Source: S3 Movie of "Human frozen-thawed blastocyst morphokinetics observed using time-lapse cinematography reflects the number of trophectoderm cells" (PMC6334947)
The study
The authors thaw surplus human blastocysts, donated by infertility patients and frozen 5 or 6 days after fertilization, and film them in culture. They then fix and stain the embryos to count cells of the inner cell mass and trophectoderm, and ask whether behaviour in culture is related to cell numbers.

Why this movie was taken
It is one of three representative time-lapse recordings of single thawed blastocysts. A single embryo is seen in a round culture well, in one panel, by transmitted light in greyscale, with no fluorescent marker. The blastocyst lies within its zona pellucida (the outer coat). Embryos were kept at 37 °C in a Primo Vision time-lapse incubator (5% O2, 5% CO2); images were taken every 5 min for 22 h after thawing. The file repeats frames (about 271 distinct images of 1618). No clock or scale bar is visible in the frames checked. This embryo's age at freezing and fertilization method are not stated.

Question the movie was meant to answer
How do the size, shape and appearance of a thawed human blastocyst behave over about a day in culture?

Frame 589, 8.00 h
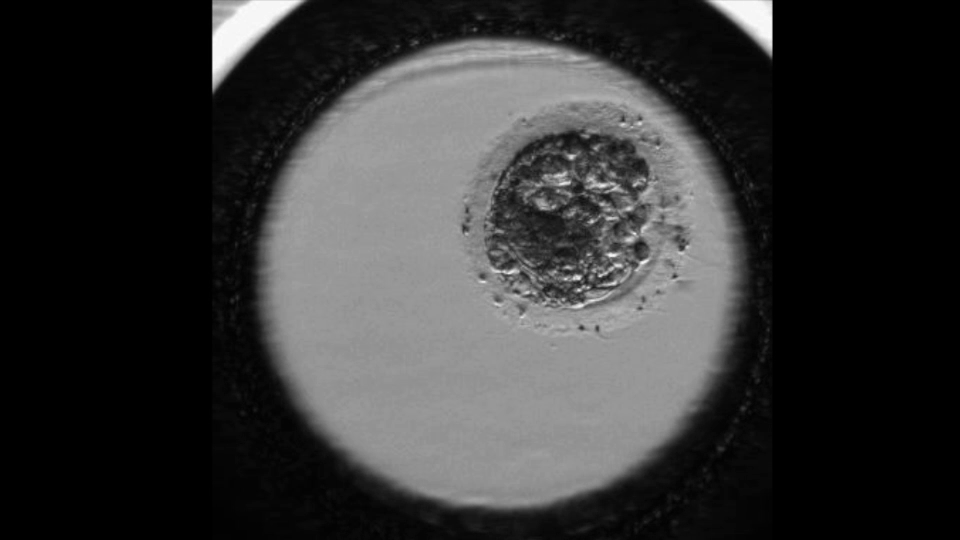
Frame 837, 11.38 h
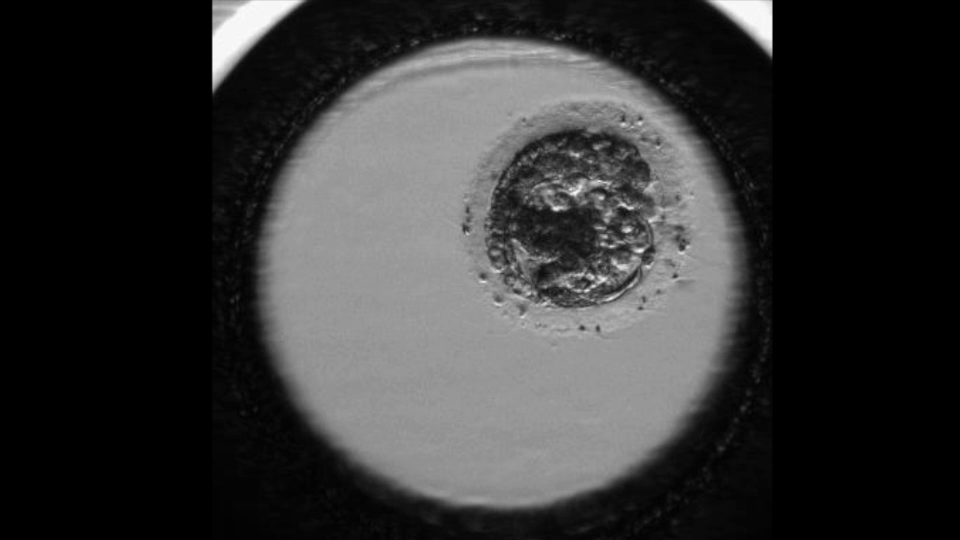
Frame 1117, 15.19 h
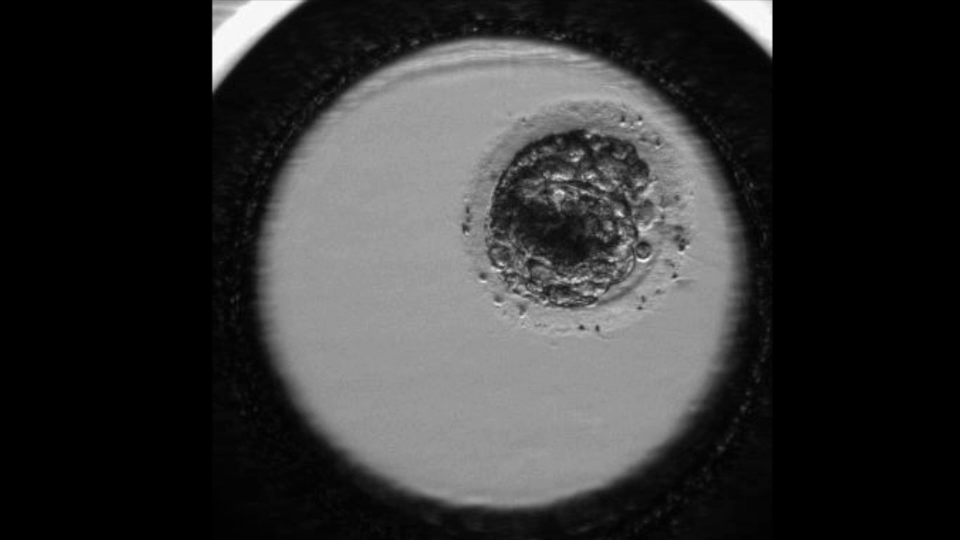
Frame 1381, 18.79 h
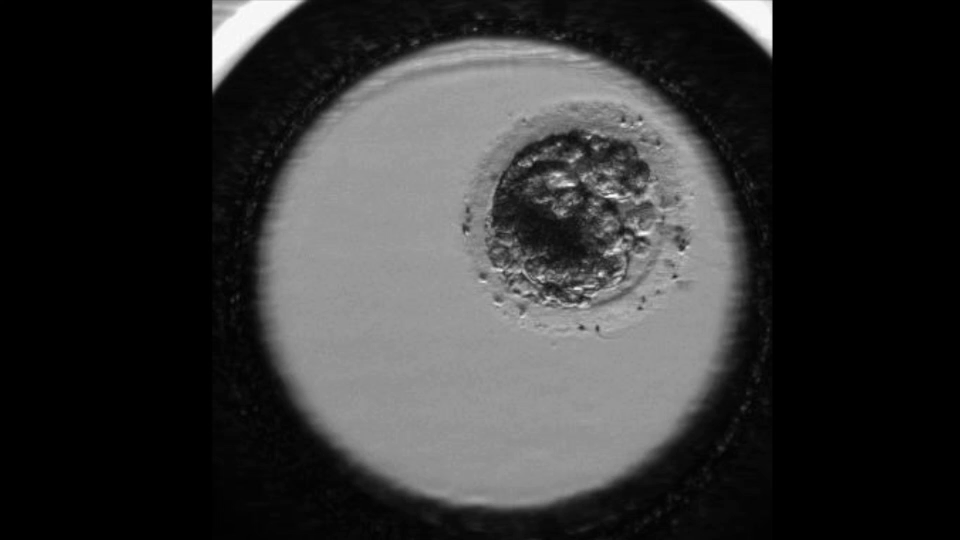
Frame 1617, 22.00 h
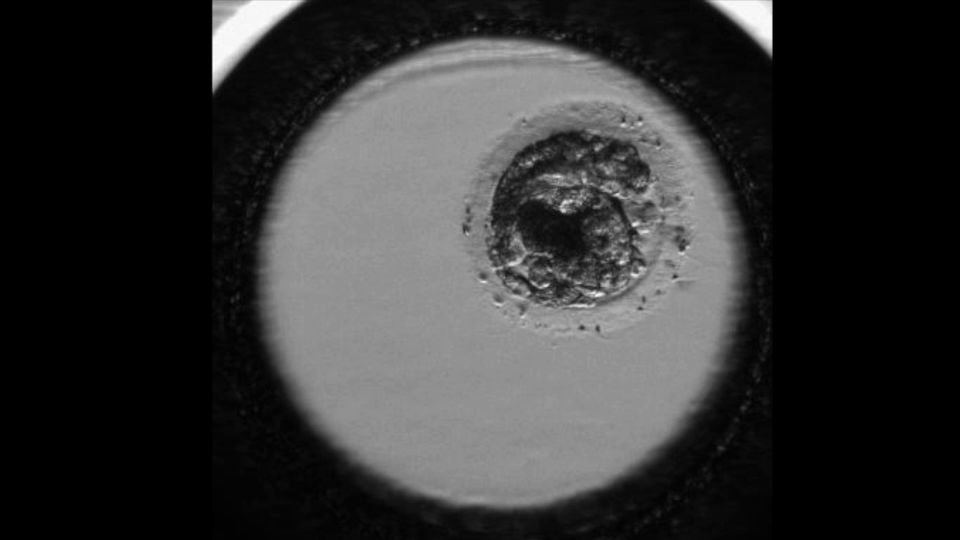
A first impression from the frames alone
Volume cycles are nearly symmetric and become faster, rather than slow filling with sudden collapse. Seen (times from the notes and sheets): the flank advances over about 3.2 h (8.1-11.3 h) and withdraws over about 2.8 h (11.6-14.4 h). It then advances over about 1.8 h (14.6-16.4 h) and withdraws over about 1.5 h (16.7-18.2 h). Each fall lasts nearly as long as the rise before it, and the second cycle is shorter in both phases yet reaches further out. Peaks lie about 5 h apart, and a third rise is starting at the end. Established: blastocysts are usually described as filling slowly and collapsing within minutes when junctions fail under pressure, which gives a sawtooth. Inference: a symmetric course fits a slowly varying balance, such as waxing and waning pump activity, changing junction permeability or slow changes in cortical tension, better than rupture at a pressure threshold. With only two complete cycles, regular periodicity is not shown.

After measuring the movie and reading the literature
Failed blastocyst swells and shrinks, once smoothly
A thawed, fragmented human blastocyst that its authors class as never expanding still swelled and shrank a little inside its coat; one of its three later withdrawals was smooth and as slow as the rise before it, while the other two were quicker or jerky.

Two limits come first. Nothing here tests a cause, and the check for swelling on the far side worked in one cycle and failed in the other. Of three flank withdrawals after 2 h, only one fits the first reader's description.

S3 is an embryo its authors label 'no expansion and many fragmentations', from a group said not to contract. After early post-thaw shrinkage it slowly refills, and part of its outline then moves out to the zona and back.

The last full cycle is as described. Four edge traces on smooth membrane rise over 1.1-1.3 h and fall over 1.1 h (10-90%), with at most 15% of the fall in one 5-minute step. Zona and well are still. A clear crescent opens on the opposite side: brightness there follows the flank with r = 0.90. That is what a filling and emptying cavity would give. Edge tracking of that far wall was unreliable (r 0.34-0.76), so its movement rests on the kymograph by eye and on brightness.

The other two withdrawals do not fit. In cycle 1 the flank rests on the zona for about an hour, breaks away sharply at 11.7 h and makes its main fall in 0.5-0.8 h. The far side shows no matching change (r = -0.01), and the later 'withdrawal' includes a one-step shift at 13.4 h. The withdrawal at 8.1 h put 59% of its change into two steps and was left out. 'Further out' depends on angle. Neither acceleration nor rhythm is shown.

S2 shows what a collapse looks like by comparison: 78% of one fall in a single step, with similar sudden falls near 11.3 and 16.3 h. But S2 also has weaker falls spread over about half an hour, with roughly half in one step. The contrast is therefore less clean than slow against sudden, and fall speed may partly follow fall size.

My reading is that a small, leaky cavity filled and emptied in cycle 2, with mechanical release contributing earlier. Sudden rupture is unlikely for cycle 2 and open for 8.1 h. Leak, pump and tension remain inference.

The figures opened (1, 2, 4, 6, 7, 8) plot no waveform, and show Non-Expanded embryos only as nuclei and counts. The 'no contraction' statement probably reflects a definition that starts from an expanded blastocyst. Weak contractions or 'pumping' are already named. What remains new is one smooth cycle in one embryo, worth pursuing only if the other nine Non-Expanded recordings can be measured.

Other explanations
1. Junction opening or rupture: against a sudden one for cycle 2; not excluded at 8.1 h, nor as a small slow leak in cycle 1, whose fall begins sharply after ~1 h of zona contact. Probability 0.22 as main cause.
2. Shift, rotation or adhesion release without volume change: supported at 13.4 h and compatible with cycle 1's lack of a far-side response; against for cycle 2 because a clear space opens on the far side. Probability 0.2.
3. Blebs or extruded cells altering the outline, or cells moving through focus: they confound traces at 0-15 deg; smooth membrane is followed at 18-28 deg in cycle 2. Probability 0.08.
4. Stage drift or spliced frames: excluded by the static zona and well.

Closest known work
Nearest opened: PMC10546075 (passages read), a review that cites Gilboa 2021 on weak contractions or 'pumping' and Niimura 2003 on weak contractions (<20% volume). Same kind of small cavity fall. Those originals were not found or opened, so whether they already show equal rise and fall is unknown.
PMC11247853 (passages read): human blastocyst collapse measured by AI; rapid falls, most refill within 3 h, also before full blastocyst formation. Differs: fast fall, 10-min imaging.
PMC6993166 (passages read): contraction percentage and ploidy; no fall-time waveform in passages read.
PMC8933899 (passages read): expansion curves; collapses left out.
PMC6773445 (abstract only): pressure feedback on zebrafish ear lumen; analogue only.
Left as new: one smooth, hour-scale, near-symmetric cycle in one embryo classed as Non-Expanded.

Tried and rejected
Texture segmentation of S3 took in zona debris. First-crossing edge traces failed near zona line and blebs. Gap area clips at zona contact and underestimates. Left-wall tracking failed twice; widths and the 0.76 correlation from a check are not used. S2 segmentation keeps part of the gap during collapse and fails after ~14 h, and only the first S2 collapse trace followed the embryo edge. Frame-difference peaks (S2 up to 2.65x, S3 up to 1.88x median) are supportive only. S2 weak falls: segmented area 33,660 to 29,179 px over 2.42-2.83 h (50% in one step) and 30,600 to 27,858 over 3.42-3.92 h (46% in one step); another near 20.4 h spans several frames (my arithmetic). Regular period, acceleration and a general symmetric waveform are rejected.

